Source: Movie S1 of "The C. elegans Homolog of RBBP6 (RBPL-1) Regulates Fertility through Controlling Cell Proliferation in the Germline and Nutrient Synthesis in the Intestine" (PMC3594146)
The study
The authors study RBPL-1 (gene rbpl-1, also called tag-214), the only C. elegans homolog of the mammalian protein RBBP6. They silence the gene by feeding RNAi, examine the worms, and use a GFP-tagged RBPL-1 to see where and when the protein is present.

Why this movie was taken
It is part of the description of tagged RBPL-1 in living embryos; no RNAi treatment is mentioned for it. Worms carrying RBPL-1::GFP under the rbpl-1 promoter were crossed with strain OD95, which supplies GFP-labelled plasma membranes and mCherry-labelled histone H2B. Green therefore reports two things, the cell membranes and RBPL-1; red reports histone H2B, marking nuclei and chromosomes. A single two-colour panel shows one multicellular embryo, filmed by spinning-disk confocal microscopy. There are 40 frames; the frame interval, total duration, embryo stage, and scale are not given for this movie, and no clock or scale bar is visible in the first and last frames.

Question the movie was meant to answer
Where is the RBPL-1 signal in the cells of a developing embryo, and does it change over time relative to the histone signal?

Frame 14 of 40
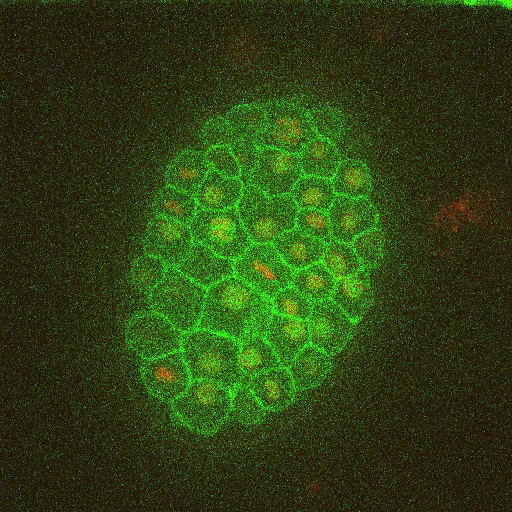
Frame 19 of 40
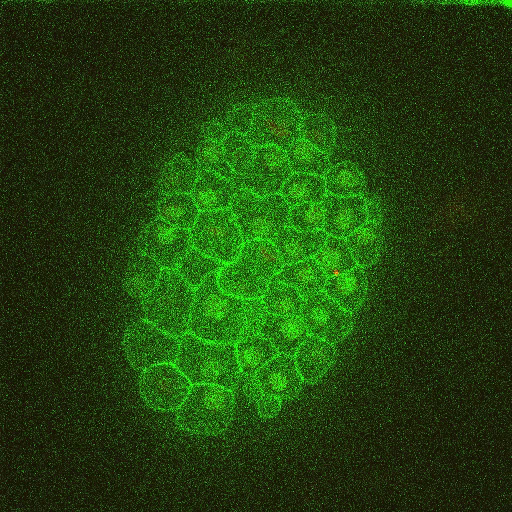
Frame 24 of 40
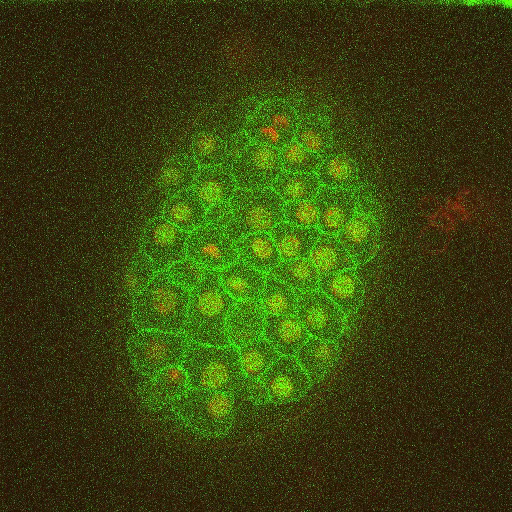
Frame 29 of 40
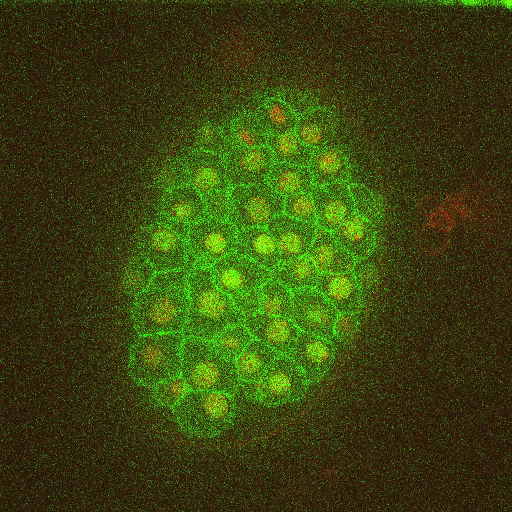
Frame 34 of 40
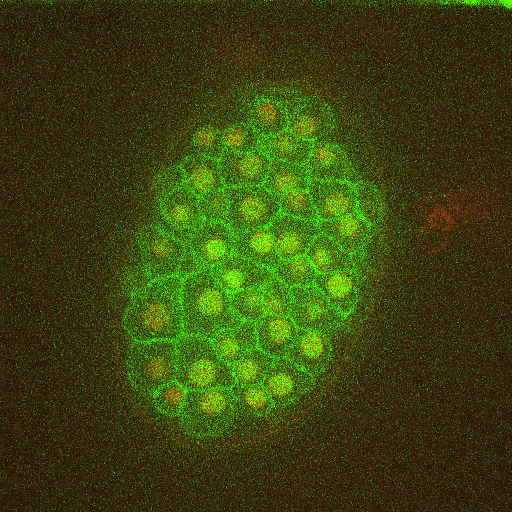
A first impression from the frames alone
A late, apparently unequal division of an RBPL-1-poor cell leaves a small cell with compact, H2B-rich chromatin that barely refills. Seen: the mother has a round, H2B-rich, GFP-poor nucleus at frame 1, condenses by frames 11-14 and divides at about frames 21-24. The daughter left in plane is much smaller, and its compact H2B nucleus stays nearly as GFP-poor as cytoplasm through frame 40, whereas other daughters refill in about 5-8 frames. Known: germline P blastomeres divide late and often unequally, are transcriptionally repressed, and can silence transgenes. Inference: this may be a P-lineage cell with low RBPL-1 or a silenced reporter. Only one daughter is seen, so size asymmetry is unproven, and depth weakens GFP more than red H2B.

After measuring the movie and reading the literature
One worm embryo cell lacks a nuclear protein
In this one worm embryo, an edge cell shows almost none of the green-tagged protein in its nucleus before it divides, and its one visible daughter stays nearly empty for about nineteen frames while nine other followed nuclei gain it; the cell might be the future germ cell, but that could not be tested.

Identity and cause could not be tested: there is no germline marker, lineage trace, z-stack or second embryo, and the paper's other movie is a crop of this one. What follows is one mother and one visible daughter.

The embryo carries RBPL-1::GFP that becomes detectable at about the 30-cell stage. Green returns to nuclei after mitosis. The first reader picked a lower-left rim cell that seemed left out.

That core observation holds. Before division its nucleus is large and rich in histone signal, yet green barely exceeds cytoplasm: 3.1 grey levels, against 17 in a similar rim cell and 54-60 in two interior cells. Among large round nuclei it was lowest in 9 of 11 testable frames; frame 3 went against it and frame 7 was a tie. It reaches metaphase at 14-15 and probably anaphase at 16-18; the daughter is distinct at about 24-25.

The daughter stays near 10 over frames 31-40. Among 34-39 nuclei it had the lowest green-to-red ratio in 8 of 12 frames, but ranked second to fifth in frames 29, 30, 31 and 33. Followed from frame 22, it never reached 25 above cytoplasm, while nine of nine other tracks did. The contrast is not perfectly clean: one top daughter took 11 frames and later dipped to 9, and one mid-right track stayed modest and may have switched nuclei. Edge position alone does not explain the deficit.

Two parts fail. The daughter's section is about 30 pixels against 38 for an equal split, but its sister leaves the plane, so unequal division is unproven. Its chromatin resembles that of other small nuclei.

A non-transcribing cell would keep inherited markers but lack newly made GFP. Germline precursors are such cells until P4 divides, and nucleolar proteins also single out this nucleus. I put P4 at about 45%, perhaps with transgene silencing. Against it, published Z2/Z3 activate soon after birth, P4 divides symmetrically, and two other rim pairs are dim. A somatic cell with late expression is nearly as likely.

The source text and the figures showing tagged RBPL-1 (Figs 5, S3, S4) do not mention such a cell. Under the germline reading this is an expected outcome of known silencing. Only absence of native RBPL-1 would be new, and one transgene in one plane cannot show it.

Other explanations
1) A somatic cell whose lineage expresses the transgene late (about 35%). For: top pair dG 24-26 and left-flank pair 20-25 are intermediate; the second top daughter refills slowly. Against: the mother is near zero and the daughter was lowest in 8 of 12 frames.
2) Depth or optical loss of green (about 10%). For: dG/dR correlates weakly with edge distance (r 0.06-0.44) and the lowest nuclei are often at the rim. Against: rim median 0.79-0.98 against 0.82-1.03 overall in the six frames tested; the neighbour at the same edge has N/C 1.54; local cytoplasm green is about 113. True depth is untested.
3) Sick cell or delayed mitotic exit (about 5%). Against: normal-looking prophase and metaphase, and refill in 9 of 9 other tracks.
4) Mosaic transgene loss: unlikely in a stable line back-crossed five times, not tested.
5) Exclusion or degradation of RBPL-1 in a transcribing cell: not excluded, no support.
For the small size, an off-centre section through an equal daughter is as likely as real asymmetry.

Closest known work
Nearest: PMC3388055 (opened). Nucleolar markers stay as dispersed dots in the single germline nucleus to about 100 cells; nucleoli appear after P4 divides (40 of 40 Z2/Z3 cells). Same: one nucleus differs from its neighbours for nucleolar proteins. Different: other proteins, redistributed rather than absent; identity shown with PGL-1; Z2/Z3 recover.
PMC3146070 (opened): active polymerase mark absent in P1-P4, present in Z2/Z3; P4 divides symmetrically.
PMC11631511 (opened): PIE-1 and TOP-2/condensin II repress transcription in P2-P4.
PMC11364987 (opened): a bombardment GFP transgene silenced in germ cells and early embryos, while the CRISPR tag is visible.
PMC5571195 (opened): P0-P3 divide unequally even without an eggshell.
Left as new: only that RBPL-1::GFP is nearly missing from one unidentified cell and one daughter. My RBPL-1 search returned only the source paper on this protein.

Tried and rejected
Edge dimming as the main cause: not supported by the rim comparison. Bleaching, repeated frames and the frame 18-21 red drop do not explain it. Red-to-green bleed-through masking a total absence: small, since red-rich mitotic chromatin has dG at or below 0. Distinctively compact chromatin: not supported. The earlier wording that every other visible cell acquires GFP: dropped, because only nine other tracks were followed. Independent repetition: impossible.

